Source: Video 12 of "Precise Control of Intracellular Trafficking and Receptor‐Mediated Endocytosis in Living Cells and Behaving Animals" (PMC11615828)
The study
The authors build a tool in which a chemical or light makes two protein tags bind each other, one tag on a chosen vesicle type and the other on the cytoskeleton, and they film vesicle movement in living cells.

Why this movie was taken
It tests a plant-hormone (gibberellin) version of the tool. A COS7 cell expresses TGN38-mNeon-GAIs (green, marker of post-Golgi vesicles) and EMTB-CFP-mGID1 (on microtubules, not shown). The engineered gibberellin GA3-AM (100 µM), which makes GAIs and mGID1 bind, is added; the moment of addition is not given in the text. Top left: whole view; top right: computed vesicle trajectories, with colour probably coding mean speed (no key shown). The white box is enlarged below each. Widefield fluorescence, stated as every 2.5 s for 5 min; the printed clock runs 0 to 300 s, although 151 frames would suggest about 2 s each. Scale bar 10 µm, apparently for the top panels; the lower bar is not stated separately.

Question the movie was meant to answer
Does the movement of the labelled vesicles differ before and after GA3-AM, and if so how, when and where in the cell?

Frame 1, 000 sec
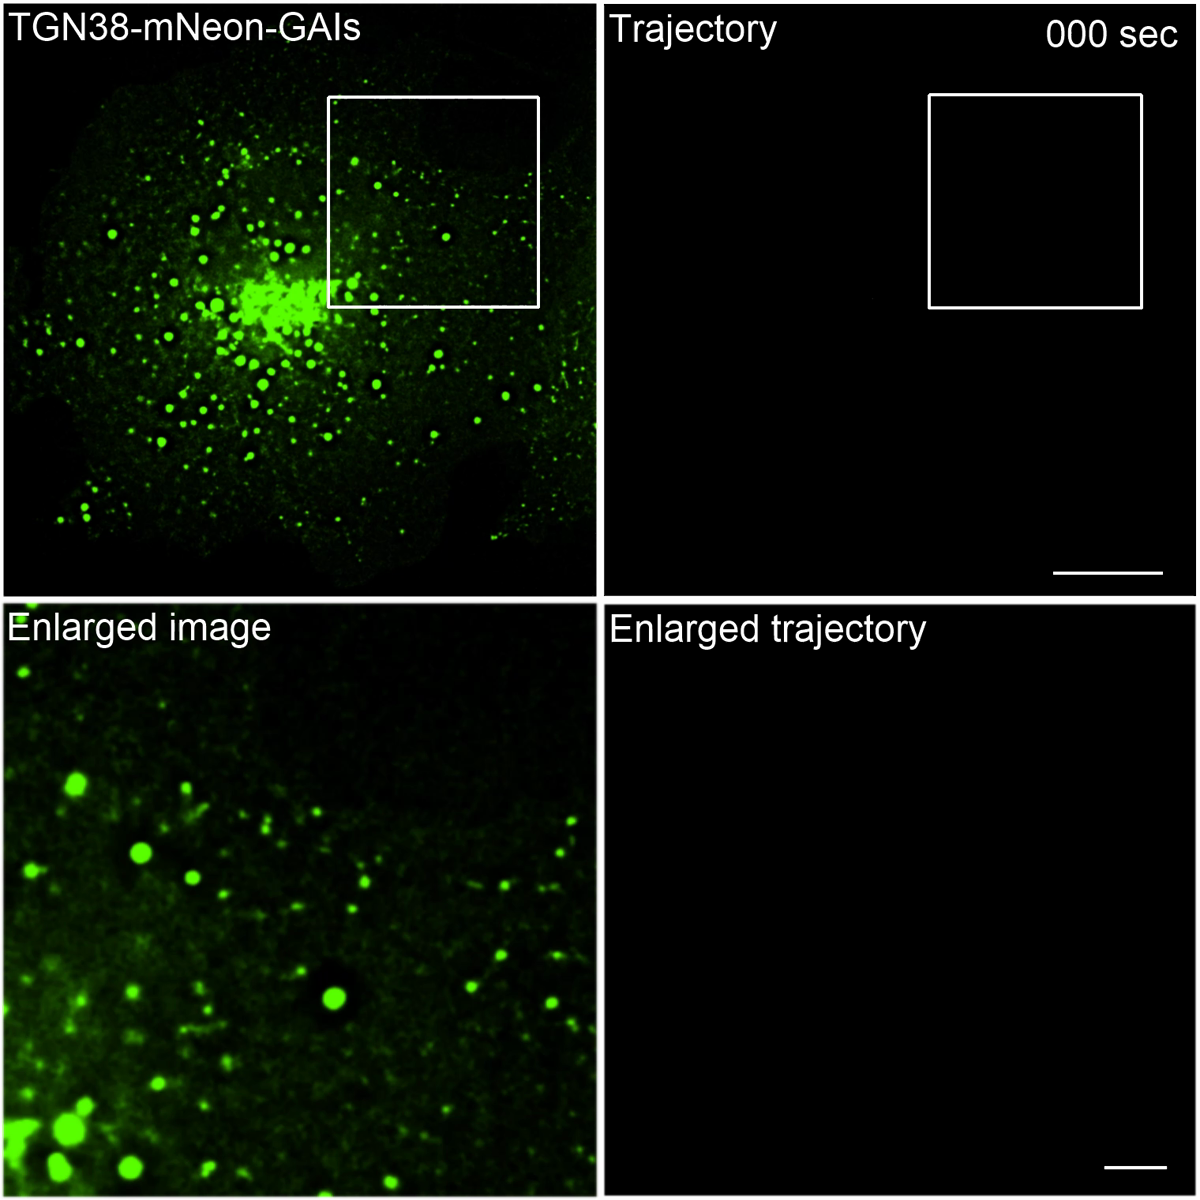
This COS7 cell is sorting membrane at its trans-Golgi network (TGN) and sending it out in carriers, which TGN38-mNeon-GAIs marks. In other work, TGN38 cycles between the TGN, plasma membrane and endosomes, so the labelled carriers probably include both outbound and returning ones. Such carriers normally run along microtubules in bursts, kinesins pulling toward the periphery and dynein toward the cell centre, with pauses between.

The experiment adds a brake. EMTB holds mGID1 along the microtubules, unseen here. GA3-AM should cross the membrane, be cleaved by esterases to GA3, and let mGID1 grip the GAIs on the vesicles. Many such bonds per vesicle should tether it to the track and stall its motors; diffusing vesicles could be captured too.

At time zero the reporter is densest in a central cluster, probably the TGN with crowded carriers. Large round vesicles surround it, perhaps endosomal or swollen by overexpression, while small puncta extend to the thin periphery. In the enlarged region a few carriers are elongated, which fits tubular carriers or movement during the exposure. The vesicles are dispersed, not lined up in filament-like rows, so no extensive recruitment to microtubules is evident. No trajectories are drawn yet, so motility cannot be judged, and this frame cannot establish whether the drug is present.

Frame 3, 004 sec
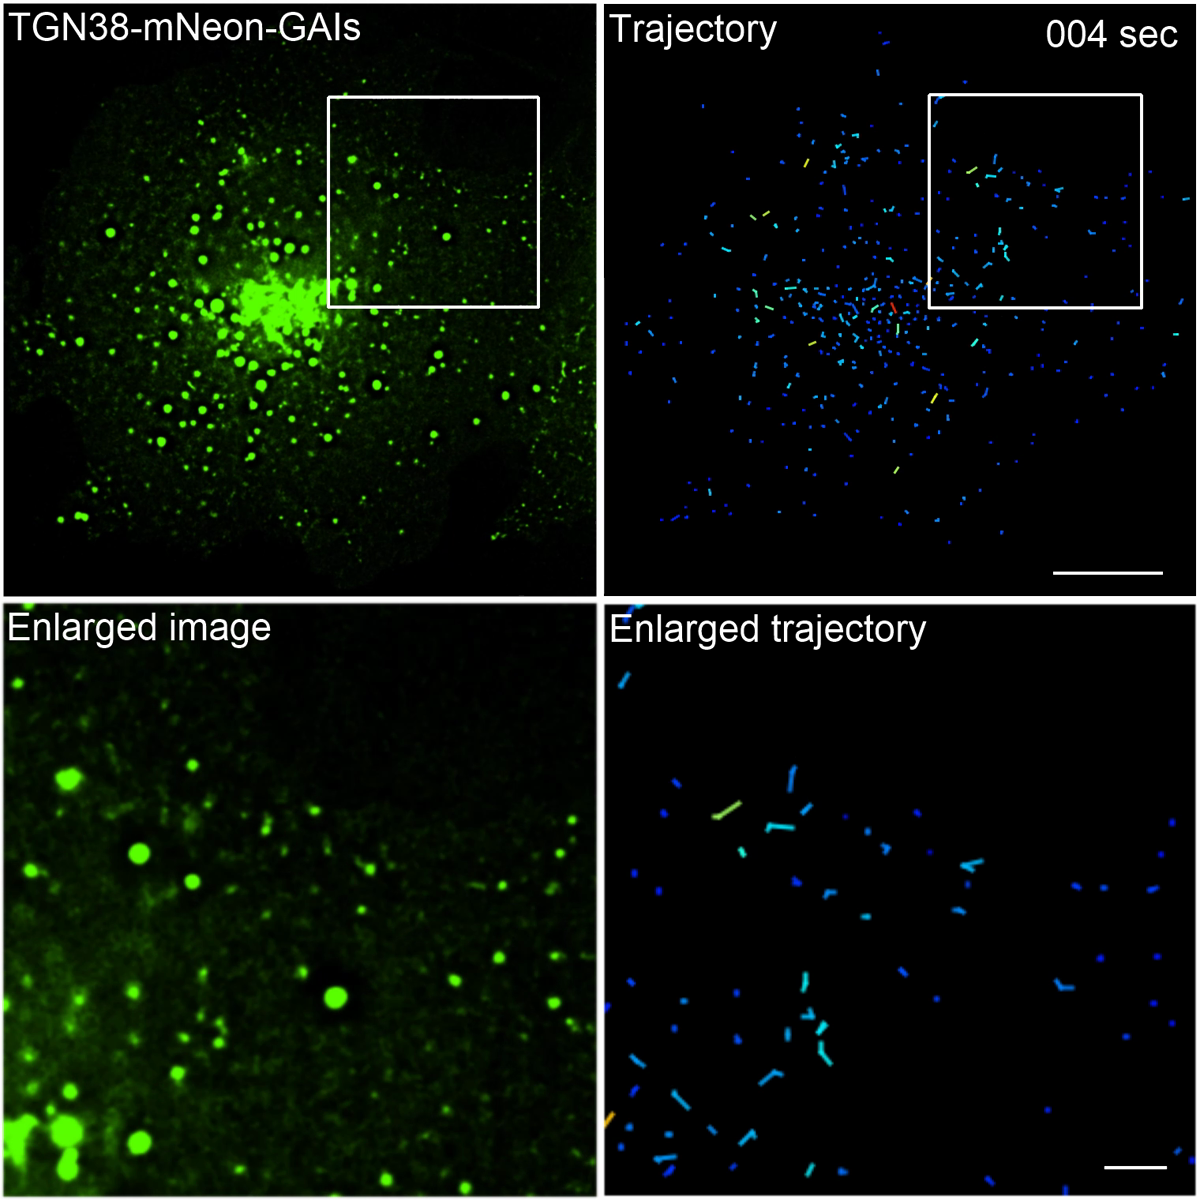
The cell's post-Golgi transport is active but uneven: over these 4 s some carriers run while most barely move. Near the central cluster, one large vesicle stays put for the first 2 s, then moves most of a micrometre in the next 2 s, assuming the 10 µm bar applies to the whole view. That pause-then-run, at roughly 0.4 µm/s, suggests a motor engaging on a microtubule, though the track itself is unseen. A small carrier farther out does the reverse, taking a larger step and then slowing.

Meanwhile the large vesicle in the outer cytoplasm and many puncta near the edge scarcely shift, leaving dot-like trajectories. They may be paused, docked or confined, so immobility alone does not show GAIs–mGID1 tethering. The few fastest tracks are scattered; the one in the crowded centre could be a mislinked vesicle. Transport is clearly not globally arrested, so this serves as an early reference, though it cannot show whether GA3-AM is present.

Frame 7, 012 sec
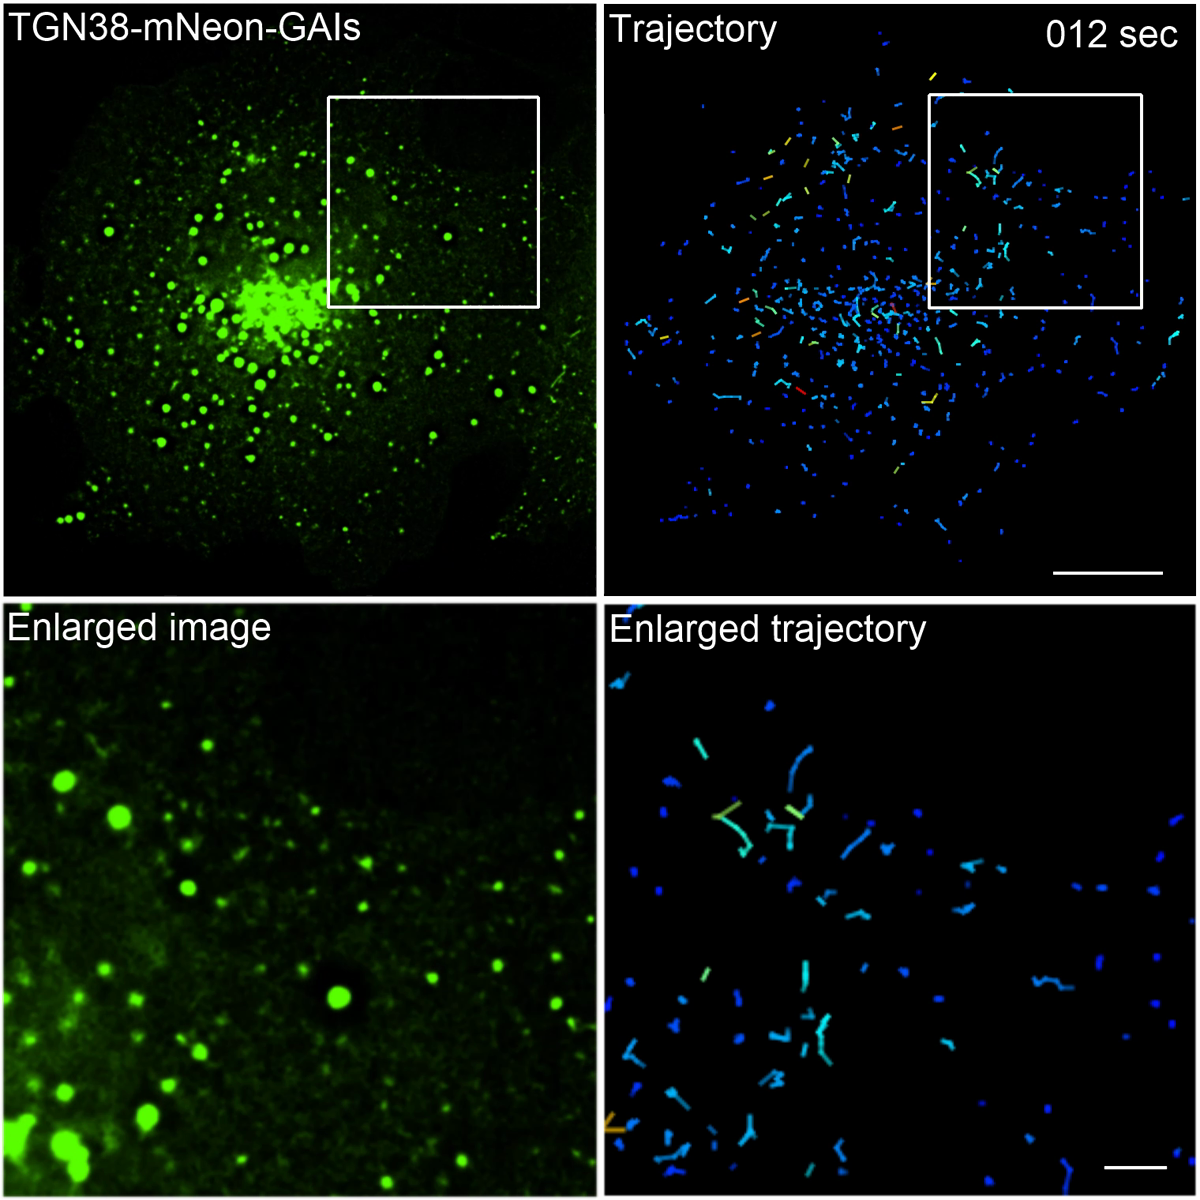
The cell is still transporting TGN38-mNeon-GAIs carriers in both directions, with no sign of a general brake. One large vesicle travels about 1.3 µm over these 8 s along a curved path, mostly around the cell centre and slightly outward. A smaller neighbour nearer the edge moves outward, then nearly stops by 10 s, while another in the outer cytoplasm creeps inward and slows. Such asynchronous reversals of fortune suggest motors engaging and releasing on individual vesicles; a common tether would slow them together.

Between the centre and the periphery, two small puncta come together by 6 s and stay as one brighter body, which then moves inward at roughly 0.3 µm/s before slowing. This may be fusion or clustering followed by a dynein-driven run, though overlap in widefield cannot be excluded.

The large outer vesicle and many edge puncta remain nearly still, as before. Longer trajectories reflect accumulated time, not acceleration.

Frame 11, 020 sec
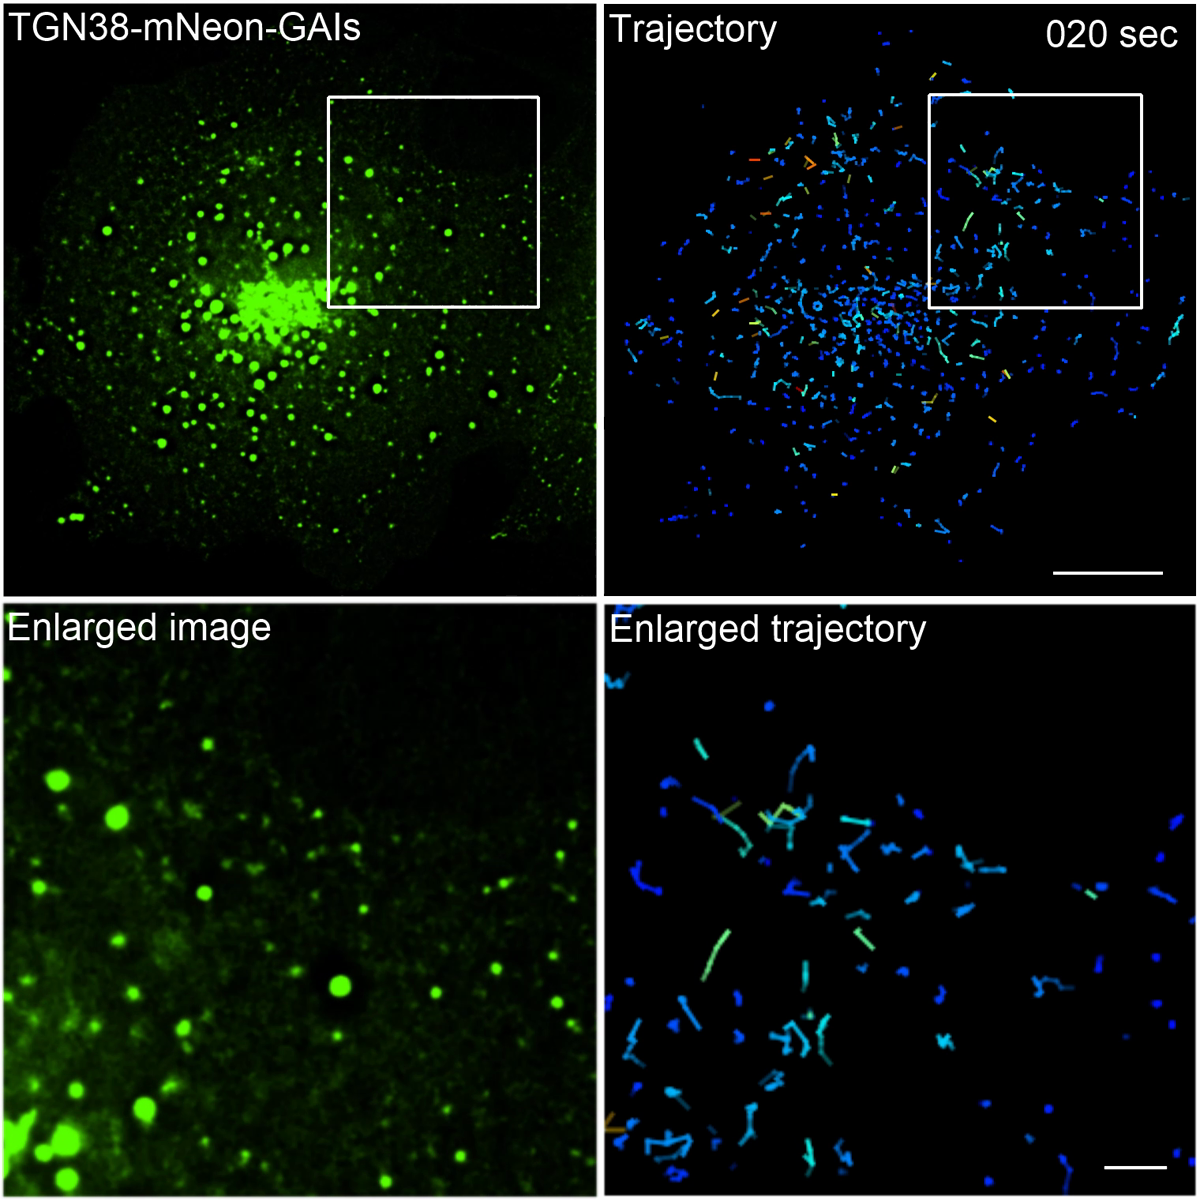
The cell's carriers still move freely, and one large vesicle now shows that the motion can reverse. It jumps about 1.1 µm toward its large neighbour by 14 s (about 0.55 µm/s), steps back most of the way by 16 s, pauses, then returns close to its start by 20 s. Opposing motors taking turns on one microtubule could do this; elastic recoil from a membrane or cytoskeletal link is another possibility. Its net displacement is tiny despite real transport, so start-to-end distance alone would misread it as stalled.

Nearer the centre, a smaller carrier runs outward, reaching roughly 0.3 µm/s between 14 and 18 s, then slips back slightly, consistent with a kinesin-driven run ending. A medium vesicle that had barely moved takes an outward step after 18 s.

The large outer vesicle only creeps, and many edge puncta stay put. Carriers do not line up in rows, so neither widespread microtubule capture nor a general brake is evident.

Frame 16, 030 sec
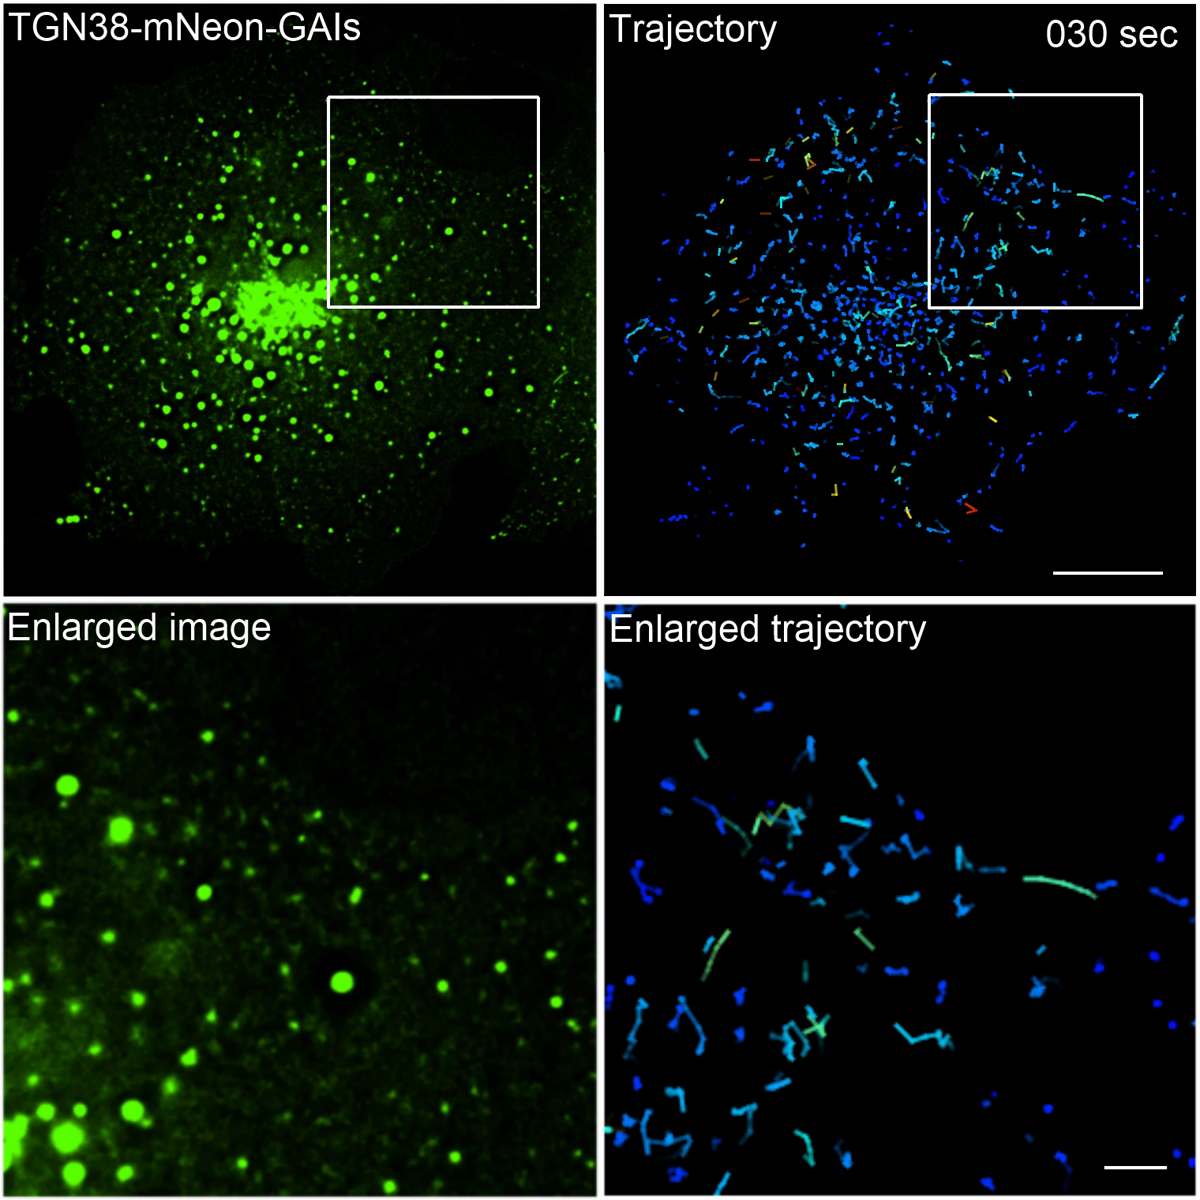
The cell's carriers are still under motor transport, and one gives the clearest sustained run so far. Of two small puncta lying close together in the outer cytoplasm, one stays put while the other moves steadily inward, covering about 2 µm in 10 s, fastest over the last 4 s. Direction and persistence fit dynein on a microtubule, more than diffusion. The pair could be a splitting carrier or just neighbours, one engaged and one held.

Nearer the centre, two puncta approach each other, slowly until 26 s and then quickly, and by 30 s form one elongated body. The outer one does most of the travelling. Contact or early fusion is possible, but two unresolved vesicles would look the same.

The large vesicle that had reversed now only creeps, and its neighbour shifts slightly and stops by about 26 s, while the large outer vesicle barely moves. With runs continuing alongside these pauses, there is still no sign of a shared brake from GAIs–mGID1 binding.

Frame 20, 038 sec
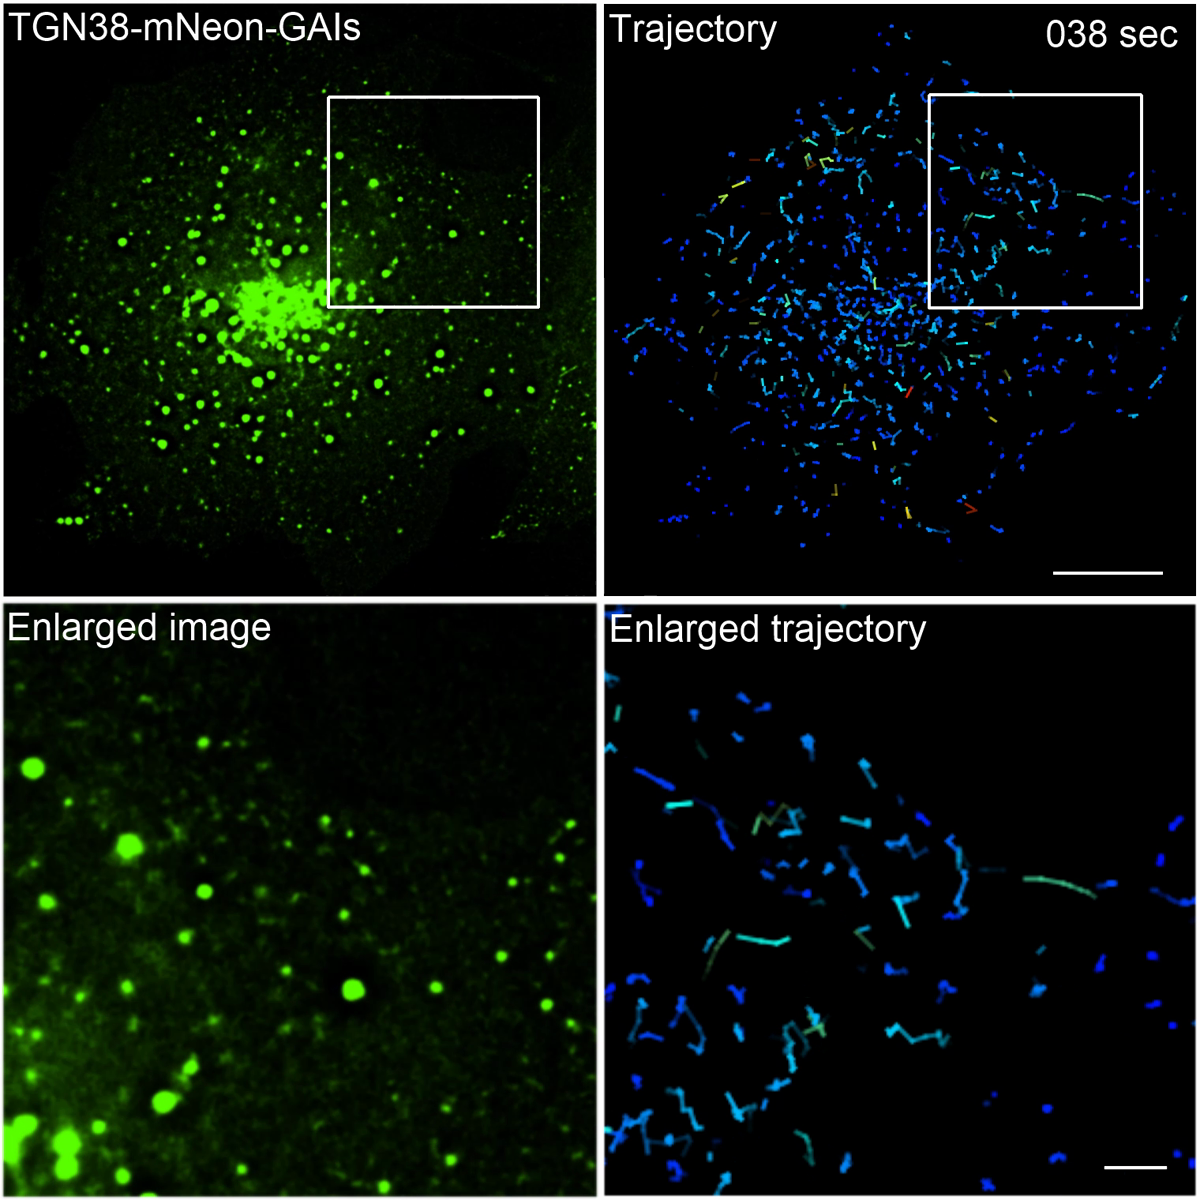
The cell's carriers are still being driven along tracks, with no shared slowdown that would point to GAIs–mGID1 tethering. One small carrier runs outward for about 2.5 µm in 8 s, starting at roughly 0.4 µm/s and slowing to about 0.2, probably a kinesin run losing pace. The two large neighbouring vesicles move apart: one travels roughly sideways to the cell's radius, with most of its movement in a burst at 34–36 s, while the other hardly shifts until a step after 36 s. Their separate timing fits individual motor engagement.

The elongated body at 30 s is resolved as two puncta by 32 s and over 1 µm apart by 34 s. That corrects the earlier suggestion of early fusion: the pair more likely made brief contact or simply passed.

The large outer vesicle creeps outward by only about 0.4 µm, and many edge puncta remain nearly still, as they have since the start, so their immobility is no new drug response.

